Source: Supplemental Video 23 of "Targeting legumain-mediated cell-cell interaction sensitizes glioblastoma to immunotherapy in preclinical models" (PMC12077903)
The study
The authors use cultured macrophages, glioblastoma cells and mouse tumour models to ask what LGMN made by tumour-associated macrophages does, and through which signals.

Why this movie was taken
It belongs to a set of four (Videos 20-23) of human THP1 macrophages, made macrophage-like with a phorbol ester, given LGMN recombinant protein with or without the STAT3 inhibitor WP1066 or the GSK3β inhibitor AR-A014418. From the order, this one is probably LGMN plus AR-A014418, but the file carries no label and the treatment is not certain. Cells in a 96-well plate were imaged in an Incucyte every 15 min for 24 h (97 frames). The grey image is unlabelled cells; no fluorescent marker is described. Coloured circles and lines are software overlays from TrackMate, marking detected cells and their tracks. The paper does not explain the colours; in the frames they run from blue at left to red at right, so they should not be read as a biological signal. Single panel; no clock or scale bar.

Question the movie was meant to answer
How do the macrophages move under this treatment, and how fast?

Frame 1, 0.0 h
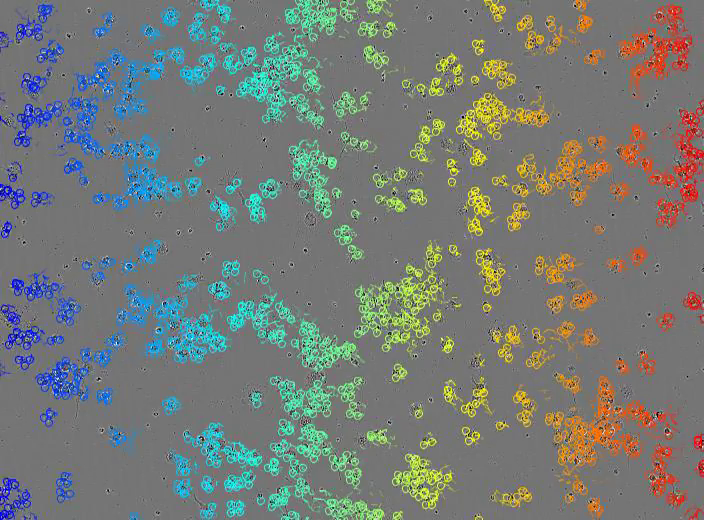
These are THP1 cells, a human monocytic leukaemia line. Phorbol ester activates protein kinase C, and in other work this makes THP1 cells largely stop entering S phase, attach and become macrophage-like [PMC7347797]. Such macrophages crawl by pushing out actin-driven protrusions, gripping the substrate through integrins and retracting the rear. Legumain is mainly a lysosomal asparaginyl protease, but it can be secreted, and in other work it binds integrin αvβ3 through an RGD motif [PMC11279811]. Added protein could therefore alter adhesion and motility signalling. STAT3 would act mainly through transcription over hours, whereas GSK3β can also regulate microtubules and adhesion turnover more directly. This well probably tests legumain with GSK3β blocked, though the treatment is unconfirmed.

At the start, the macrophages are already attached and unevenly spread, gathered in loose clusters and short chains with bare substrate between them. Some carry fine radiating processes, suggesting spread, adherent cells probing their surroundings. The small, dark, compact bodies between clusters may be poorly attached or dying cells, or debris.

Short, curling tracks already surround many cells. Since no time has elapsed, these must be drawn ahead from later positions, over a span that one frame does not reveal. They hint at mostly local wandering without a shared direction, but give no speed, and crowded or multiply detected cells could distort them.

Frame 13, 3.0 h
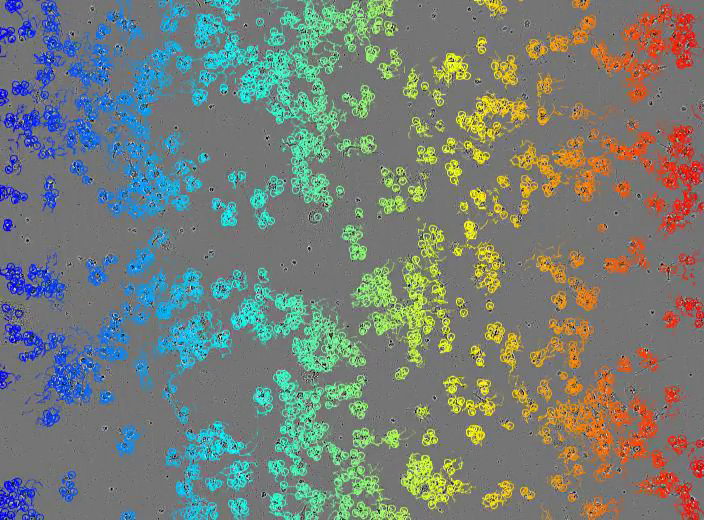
The macrophages are spreading out of their groups by local crawling. Several neighbourhoods loosen and broaden over these three hours: one large central group separates into a compact part and a looser chain, and cells bridge some of the gap between two groups at upper left. The marked area rises from about 27 to 37% of the field, with nearly three times as much ground gained as given up. Most isolated small groups barely shift, by under half a circle diameter per hour, and there is no collective advance or shared heading. This fits uncoordinated protrusion and retraction, with adhesion probably holding many cells in place.

A few cells show the crawling machinery more directly. In the upper right, one macrophage pushes a thin process roughly two cell widths into bare substrate from about 1.25 to 2 h, then withdraws it by 2.5 h. From about 2.25 h another cell leaves the end of a chain and crosses the same open lane, heading toward that group; the faint track ahead of it shows that tracks are drawn forward over a limited time. Motility therefore varies strongly between neighbours.

More circles appear, but proliferation is an unlikely explanation in PMA-treated cells over so short a time. Several circles often ring what looks like one macrophage, so spreading and textured edges are probably being detected as extra cells, which would corrupt individual speeds.

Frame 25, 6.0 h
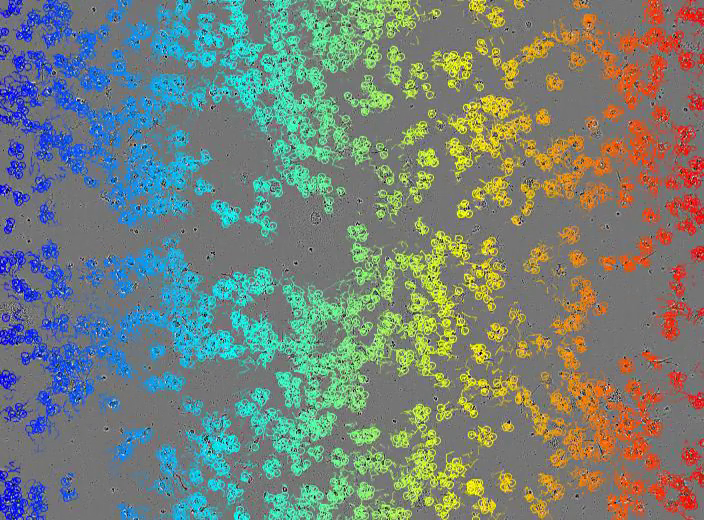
The macrophages keep leaving their clusters, and the groups are merging into a looser network. The compact central group opens gradually and becomes continuous with the chain beside it, and at left, cells spread into the narrow spaces between groups. The marked area rises from about 37 to 48% of the field, with roughly twice as much ground gained as vacated. The upper-left opening is already shrinking from its edges, while the central gap stays mostly empty. Nearly all new ground lies beside cells already there, so spread from existing groups explains the filling better than floating cells settling at random.

Most cells make short, uncoordinated moves, but not all. The macrophage that left its chain in the upper right keeps a steady course across the bare lane and stops beside the group on the far side by about 5 h. Over 2.25 to 4.5 h it covers about eight circle diameters, or roughly 3.5 per hour. Near the right edge, another cell stays put but extends a long thin process from about 3.5 to 4.5 h, withdraws it by 5.5 h and starts again. Its anchored body probably grips the substrate while the protrusion probes. Several small groups also remain almost where they were, so motility differs sharply between cells.

Circles are denser again, which repeated detection or cells flattening out of clumps could explain, so this is not evidence of division.

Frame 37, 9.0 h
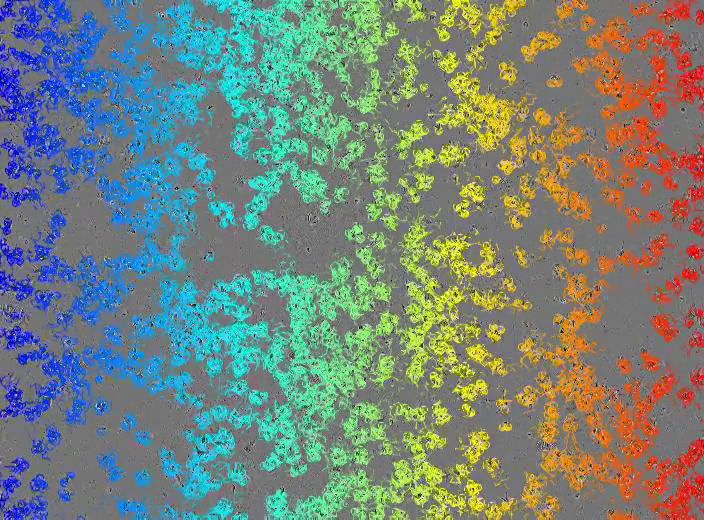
The macrophages keep dispersing by slow, mostly uncoordinated crawling, and the larger bare areas shrink further from their edges. Cells border the upper-left opening more closely from both flanks and its top, and cells below the next gap extend partway across it, although the centres remain mostly empty. The marked area reaches about 55% of the field, yet over these three hours cells also vacate nearly a quarter of the ground they held, so the spread is a net result of much local coming and going. Entry from several sides, without a common heading, argues against flow or stage drift as the main cause.

Adhesion still differs between neighbours. One compact group at the opening's edge stays almost fixed, while the chain beside it loosens and its lower end becomes a separate small group. Near the right edge, the anchored macrophage re-extends its long process, swings it to a new angle between about 6 and 7.5 h, and has retracted it by 8 h without moving its body. This is direct evidence of protrusion and withdrawal, probably because the tip failed to make a lasting grip. GSK3β inhibition could alter microtubules or adhesion turnover, but nothing here tests that.

The change is gradual, with no clear switch in speed. Denser circles still cannot be read as division, since repeated detection and flattening remain likely.

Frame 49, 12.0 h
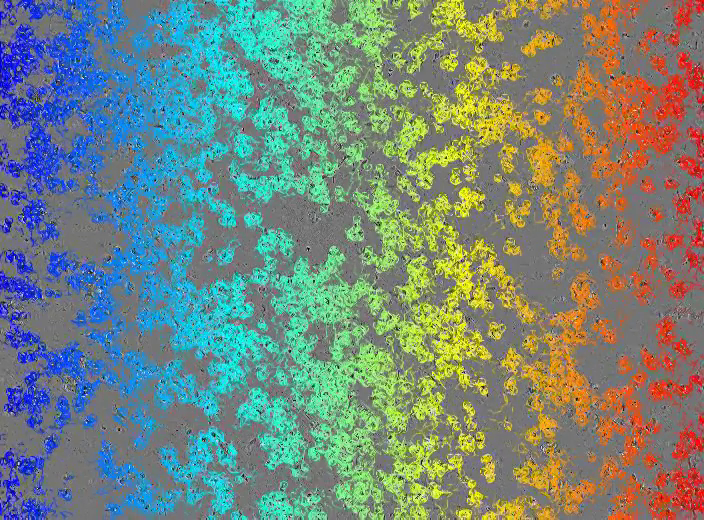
The macrophages are regrouping as well as dispersing. The upper-left opening largely fills from its flanks, mostly in the second half of this interval, and the gap below it shrinks to a smaller central space. In the dense upper-central sheet, by contrast, cells draw apart and a new oblique opening appears, mainly between about 10.5 and 12 h. Right of centre, an open, branched group draws into denser clumps, while bare lanes beside it persist. A strand of cells links this group to its neighbour around 10.5 h and later loosens, while a second link forms higher up by 12 h. Contacts seem to form and release rather than knit into a stable sheet.

Filling still wins: the marked area rises from about 55 to 63% of the field, although cells vacate about a fifth of the ground they held. Random crawling with transient cell-cell adhesion could produce both behaviours; local chemokine attraction is another possibility. Opposing movements within one field argue against a shared gradient or flow. Gap filling continues without a clear burst of motility, but crowded, duplicated detections make individual speeds unreliable. Any contribution from legumain or GSK3β inhibition remains untested here.

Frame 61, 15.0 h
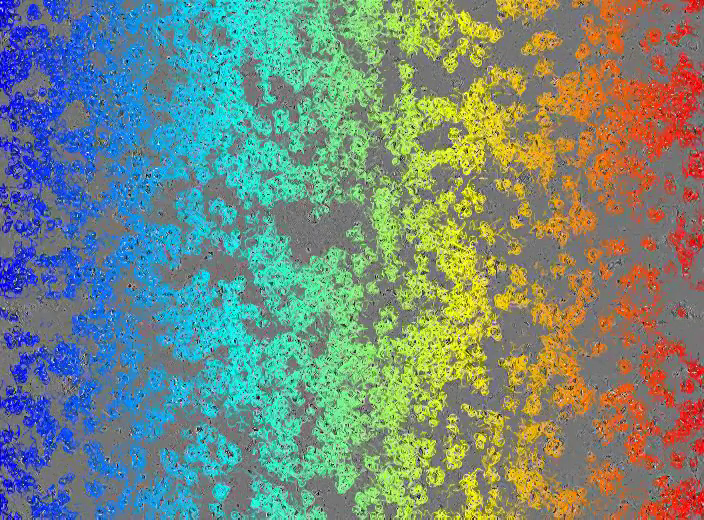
The macrophages continue to fill the field, closing more spaces than they open. The marked area rises from about 63 to 72%, with about twice as much ground gained as lost. One remaining gap toward the left fills gradually, as cells from the loose mass on its inner side and from the cluster on its outer side spread in as a thin network; by 15 h about three-quarters of it is occupied, while the bare patch below stays largely open. In the central field, small islands join larger groups and close off one side of the long-lived bare area, whose middle remains nearly empty. Meanwhile, a small hole in the dense sheet above it narrows until about 14 h and then reopens.

The pattern is net outward spread built from reversible local moves, as random crawling with transient contacts would give. Retraction or regrouping probably reopens the holes, and loss of grip by a few cells is an alternative. An isolated group near the top stays almost fixed while its surroundings change, so stage drift cannot explain the pattern and adhesion probably remains uneven. Filling looks steady, giving no sign of a delayed, transcription-like change in motility.

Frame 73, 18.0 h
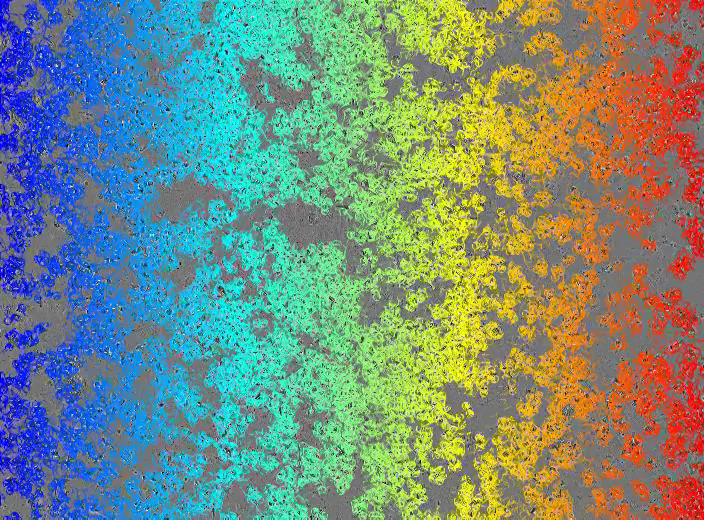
The macrophages mostly gain ground: the marked area rises from about 72 to 80% of the field, with more than twice as much ground occupied as vacated. The long-lived central opening shrinks as cells from the dense mass on its right occupy its margin, though its core stays empty. The patch below and to the left of it fills in and breaks into small holes. Above that patch, cells move the other way: a bare space already present at 15 h widens steadily until about 17 h, then begins to narrow. Retraction toward neighbours is the likeliest cause; some cells detaching is possible.

Toward the right, small islands gradually join into a looser, branched network and narrow the lane beside the dense sheet, while the wider space beyond stays mostly bare. Fixed features in the bare ground keep their place, so cell movement, not stage drift, explains the rearrangement.

This again fits random crawling with transient adhesion. Vacated ground now makes up a smaller share of what the cells hold, about a tenth over three hours, which crowding alone could cause. I see no abrupt speed change, and denser circles may still be repeated detections, so coverage, rather than cell number, is the safer reading.

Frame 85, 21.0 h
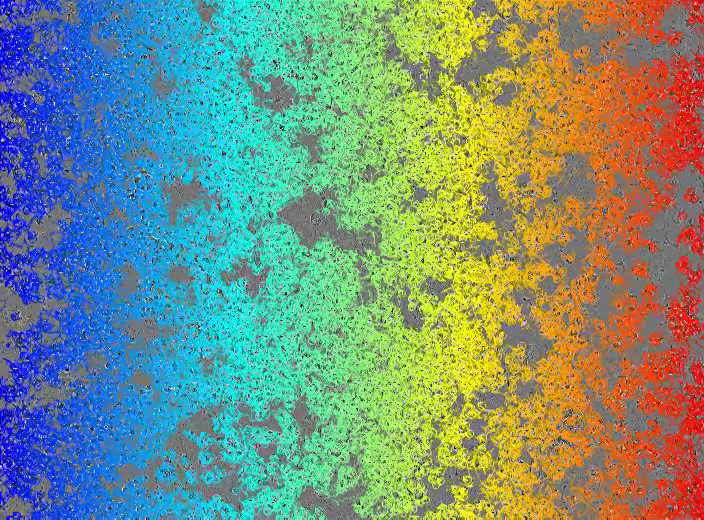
The macrophages are linking into a more continuous network, mainly by closing short gaps. The marked area rises from about 80 to 88% of the field, with nearly three times as much ground gained as lost. Toward the right, clumps that stood apart at 18 h join each other and the dense sheet, so open lanes become enclosed pockets. A larger gap at the sheet's lower edge breaks into small holes as cells enter from both sides, mostly by about 20 h. Near the far right, one compact group barely moves while the middle island broadens toward its neighbours, again suggesting uneven adhesion.

The central opening keeps shrinking. Cells close its left arm by about 20 h and narrow its core. The bare arm at its lower right, already there at 18 h, is reshaped as cells move in from the right and leave it as a slanting tail, so this is not a fresh retreat. Elsewhere cells do give up ground: another patch opens in the lower-left network around 20.5 h and persists. Retraction toward neighbours probably makes that space, though detachment is possible.

Opposite movements still favour random crawling with transient contacts over shared guidance. Motility clearly continues late in the experiment, but the crowded overlay gives no reliable speed.

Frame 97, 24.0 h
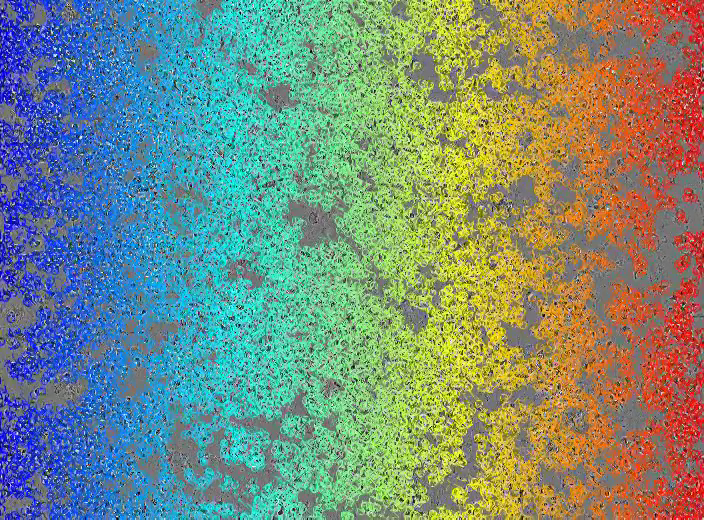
The macrophages are still exchanging ground locally at 24 h, but net filling has stopped: the marked area stays near 88% of the field, with about as much ground gained as lost. Crowding leaves little bare substrate, and tracks drawn from later positions run out over the last two hours, so some apparent loss is not cellular. In the central field, cells close the small gap above the long-lived opening and fill most of the patch to its left. They also advance into that opening's lower-right tail, reducing it to a narrow slit by about 22.5 h.

In the lower-left network, cells gather into compact islands and the bare lanes between them widen, which is hard to explain by lost tracks alone. Toward the right, pockets in the network are reshaped rather than simply sealed. One fills with scattered cells while a clear space appears beside it around 23 to 23.5 h and persists. Neighbouring cells probably retract or crawl away as others protrude inward. A few small groups at the far right barely move, and the wide space beside them stays mostly bare, consistent with uneven adhesion.

Over 24 h, the movie supports sustained crawling without a common heading, and transient contacts. Reliable speeds, and any effect of legumain or GSK3β inhibition, require validated tracks and labelled controls.

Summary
PMA-treated THP1 macrophages probably crawl by actin-driven protrusion, integrin grip and rear retraction; none of these molecules is visible here. At 0 h the cells sit in separate clusters and chains. By 6 h the clusters have loosened and merged across short gaps. By 12 h the upper-left opening has largely filled from its flanks, while cells right of centre regroup into clumps and a hole opens in the upper-central sheet. The marked area (circles plus tracks) rises steadily, from about 27% of the field at 0 h to 48% at 6 h, 63% at 12 h, 80% at 18 h and 88% at 21 h, then levels off. Gains exceed losses in every interval to 21 h, although cells vacate about a fifth to a quarter of their ground every three hours during the first 12 h.

Movement is uneven between cells. Many groups barely shift, while one macrophage crosses a bare lane on a steady course from about 2.25 to 4.5 h. Two others extend and withdraw long thin processes, the clearest direct sign of probing.

Crawling spreads cells out, but cannot alone explain so large a rise in marked area. Cell spreading, entry from outside the field, division and repeated detection could all contribute. Settling from suspension is less likely as the main source, because in the first 10 h nearly all new ground lies beside cells already there.

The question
The movie answers this partly. It shows how the population moves: local crawling in many directions, gaps filled from several sides and no shared advance. The 6, 12 and 18 h frames show this best.

How fast can be answered only in relative units, early, before crowding. Isolated small groups shift by a median of about 0.4 circle diameters per hour in the first 7 h, part of which is detection noise; the steady crosser covers about 3.5 per hour. Without a scale bar these cannot become micrometres. Several circles often ring one apparent cell, and by 18 h the crowded overlay prevents following individuals.

The three companion movies, also unlabelled, show the same kind of rise and similar group displacements. Videos 21 and 22 start near 26% and end near 90 to 93%; Video 20 starts twice as dense and nears full coverage by 9 h. The filling is therefore not peculiar to this well, and starting density confounds comparison. Any effect of legumain or GSK3β inhibition remains untested here.

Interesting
1. Marked coverage rises more than threefold. Division alone would need a doubling time near 14 h, which seems unlikely when PMA blocks most THP1 cells from entering S phase [PMC7347797]. An isolated pair at lower left does not enlarge over 12 h, so spreading is not universal. I am confident of the rise, but not its cause. Nuclear labelling, EdU and segmented cell area would separate the explanations.

2. The central opening survives to 24 h while many other gaps fill, and a textured body about one cell wide stays in place within it. This may be a stationary cell the tracker mostly misses, or a deposit that neighbours avoid, or chance may suffice. My confidence is low. Repeat wells, comparison with simulated random walks and staining of matrix and dead cells would test this.

3. Nearly stationary groups sit beside rearranging neighbours and a few persistent crawlers. This could reflect differences in integrin adhesion or PMA differentiation. My confidence is moderate for the pattern and low for the mechanism. Live imaging of paxillin, CD11b staining of tracked cells and integrin blockade would help.

